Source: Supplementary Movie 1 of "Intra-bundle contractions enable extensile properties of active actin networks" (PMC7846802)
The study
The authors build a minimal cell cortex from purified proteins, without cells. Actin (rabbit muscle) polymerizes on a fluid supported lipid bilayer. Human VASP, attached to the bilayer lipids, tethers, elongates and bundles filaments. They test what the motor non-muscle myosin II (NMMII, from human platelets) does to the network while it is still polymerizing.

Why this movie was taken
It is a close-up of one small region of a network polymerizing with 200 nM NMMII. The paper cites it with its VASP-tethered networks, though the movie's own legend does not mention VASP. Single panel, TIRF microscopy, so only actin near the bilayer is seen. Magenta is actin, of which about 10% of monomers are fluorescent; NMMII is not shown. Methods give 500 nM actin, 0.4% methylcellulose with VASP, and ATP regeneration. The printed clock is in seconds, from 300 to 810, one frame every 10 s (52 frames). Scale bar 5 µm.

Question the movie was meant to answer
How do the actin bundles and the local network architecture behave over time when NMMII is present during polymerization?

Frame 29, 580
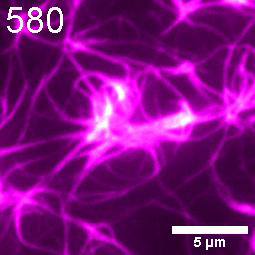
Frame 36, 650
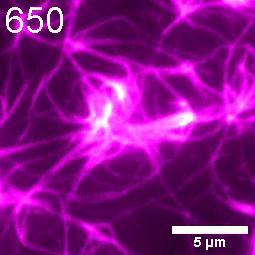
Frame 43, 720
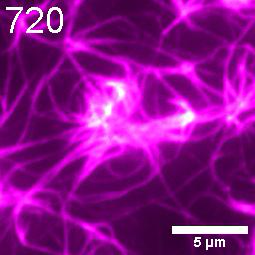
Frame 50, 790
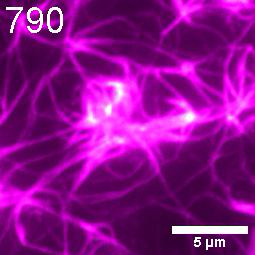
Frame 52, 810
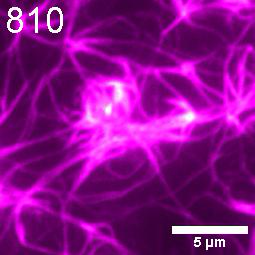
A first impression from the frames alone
Dense core disperses and actin re-condenses at the aster's edge after net growth has stopped. Seen: the compact core is dense until about 670 s, loosens into patches and a diffuse star by 720-740 s, and a new compact spot appears at the edge by 760 s, with a short bundle by 790 s. By the earlier notes, total actin signal is nearly flat and the aster loses only about 1% over 720-790 s. Established: myosin can slide, polarity-sort or fragment filaments, while passive zippering tends to coarsen bundles one way. Inference: actin is transferred between foci inside a stable aster, so condensation is reversible rather than a terminal collapse. Growth cannot easily explain it.

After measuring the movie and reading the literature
Actin core splits; half fades, half drifts
In one cluster of a lab-made actin and myosin network, a bright core about a micrometre wide thinned as growth levelled off: one half faded in place while the other half, already present, crept about half a micrometre outward, so nothing clearly dissolved and then re-formed.

The cause of this event was not tested: myosin is not visible in the movie, and no matched control without active myosin exists. What follows is one event in one cluster.

A dense actin core does thin out late in the movie, but it does not dissolve and then re-form elsewhere. The core is made of two touching bright parts. From about 670 s the right part fades where it stands. A disc on the core loses about a third of its displayed brightness by 810 s, while three neighbouring bright structures lose 10% or less. The left part already exists at 610-660 s and creeps left by about half a micrometre between 680 and 790 s, at 4-5 nm per second. The first reader's new spot at 760 s is this left part, seen once the right part has gone. It re-brightens by about 4%, some 2.5 times its frame-to-frame scatter, then dims again. Leftward spreading began near 400 s, before the growth plateau.

The plateau is real: brightness peaks near 720 s. Transfer of actin from core to edge is weakly supported: the edge gains less than a third of what the core loses, and the local region falls 3.8%. Display clipping makes core loss a lower bound. Drift and whole-field defocus are excluded, but local lifting away from the membrane is not.

The best reading, at 55%, is continued bundle splitting and outward sliding. The authors describe splitting in myosin-containing bundles and plot outward flow in what looks like this cluster. That myosin drives this late step is inferred.

Several results go against a general claim. Movie S3 is the parent field, not a repeat. Among 116 other bright points there, five lost more than a fifth of their brightness at the same stage: two by drifting, as here, and three by dimming. The myosin-free movie S2 had none of 41, but the difference is not significant (p = 0.19 raw, 0.29 after growth correction, before merging close points). The one cluster with labelled myosin keeps brightening to 800 s, and compact cores are present at 20 min in Figure 2d.

The nearest opened papers are the source itself and a bilayer study that describes local, transient actin remodelling; asters are also known to dissipate in cells. What is left as new is small: a late example of known behaviour. Speckle-labelled actin with epifluorescence at a matched plateau, with and without active myosin, would settle it.

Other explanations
1. Core material lifts out of the evanescent field or rotates in depth (about 25%, may act together with the main reading). For: edge gain is less than a third of core loss, the local box falls 3.8%, and sharpness falls in the core only. Against: the left ridge moves laterally and continuously; neighbours lose 10% or less. TIRF cannot exclude it.
2. Severing or depolymerization of the core with little regrowth (about 12%). For: missing signal; capping protein marks many barbed ends at cluster centres (Supp. Fig. 6). Against: no filament-mass measure; the paper finds monomers still entering clusters added after 20 min (Fig. 5c).
3. Photobleaching under slowed replacement (about 4% as main cause). For: several bright spots decline slightly after 710 s. Against: -32% in the core, about 0% in the loop.
4. Clipping, compression or drift (about 1% as main cause). Clipping affects amounts; the shapes recur in separately rendered S3.
5. First reader's reading, dispersal then transfer and fresh condensation (about 3%). The left focus is never lost and re-brightens by only about 4%, about 2.5 times its frame-to-frame SD.

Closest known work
Nearest: PMC7846802 (source, opened). Same field and condition; reports bundle splitting and outward flow. Left as new: only that, in 1 cluster, part of the core thins while its neighbour drifts, near the end of growth. 
PMC7175421 (opened, passages): actomyosin on a supported bilayer with local, transient changes of actin without large-scale flow, and ATP-reversible motor binding. Differs: muscle myosin, preformed filaments, iSCAT, no VASP. 
PMC6171965 (opened, passages): says cellular asters dissipate after a few minutes and models aster disassembly on parameter change; no spontaneous cycling in the model. Differs: cells and simulation. 
PMC9999349 (opened, passages): myosin-induced asters in minimal cortices; no dispersal in the passages read. It cites Ganzinger et al. 2019 on a myosin-II dynamic steady state in a minimal cortex, possibly the closest precedent; not found in open PMC, title only. 
PMC6615854 (not opened, search snippet): simulated bundle transformations.

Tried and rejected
Stage drift, whole-field defocus and rendering as main causes. S3 as an independent repeat: it is the parent field. S2 versus S3 as proof of motor dependence: not significant raw (p = 0.19) or growth-corrected (p = 0.29); after merging maxima closer than 1.5 µm, raw 6 of 117 versus 0 of 41, corrected 8 of 117 versus 1 of 41; S2 was also still growing 12% against 4% in S3. Earlier S3 window (from 300 s): 2 of 163 raw versus 0 of 50 in S2. S6 as a repeat: skeletal-myosin asters lose foci (26 of 31, 28 of 37, 18 of 29 below 0.8), so the measure detects loss at a fixed place, but whole asters move and the motor differs. S4: in a check, 1 of 5 points fell to 0.79, at low resolution, while its single cluster grew. S5: saturated. Two literature searches for named precedents did not find them.

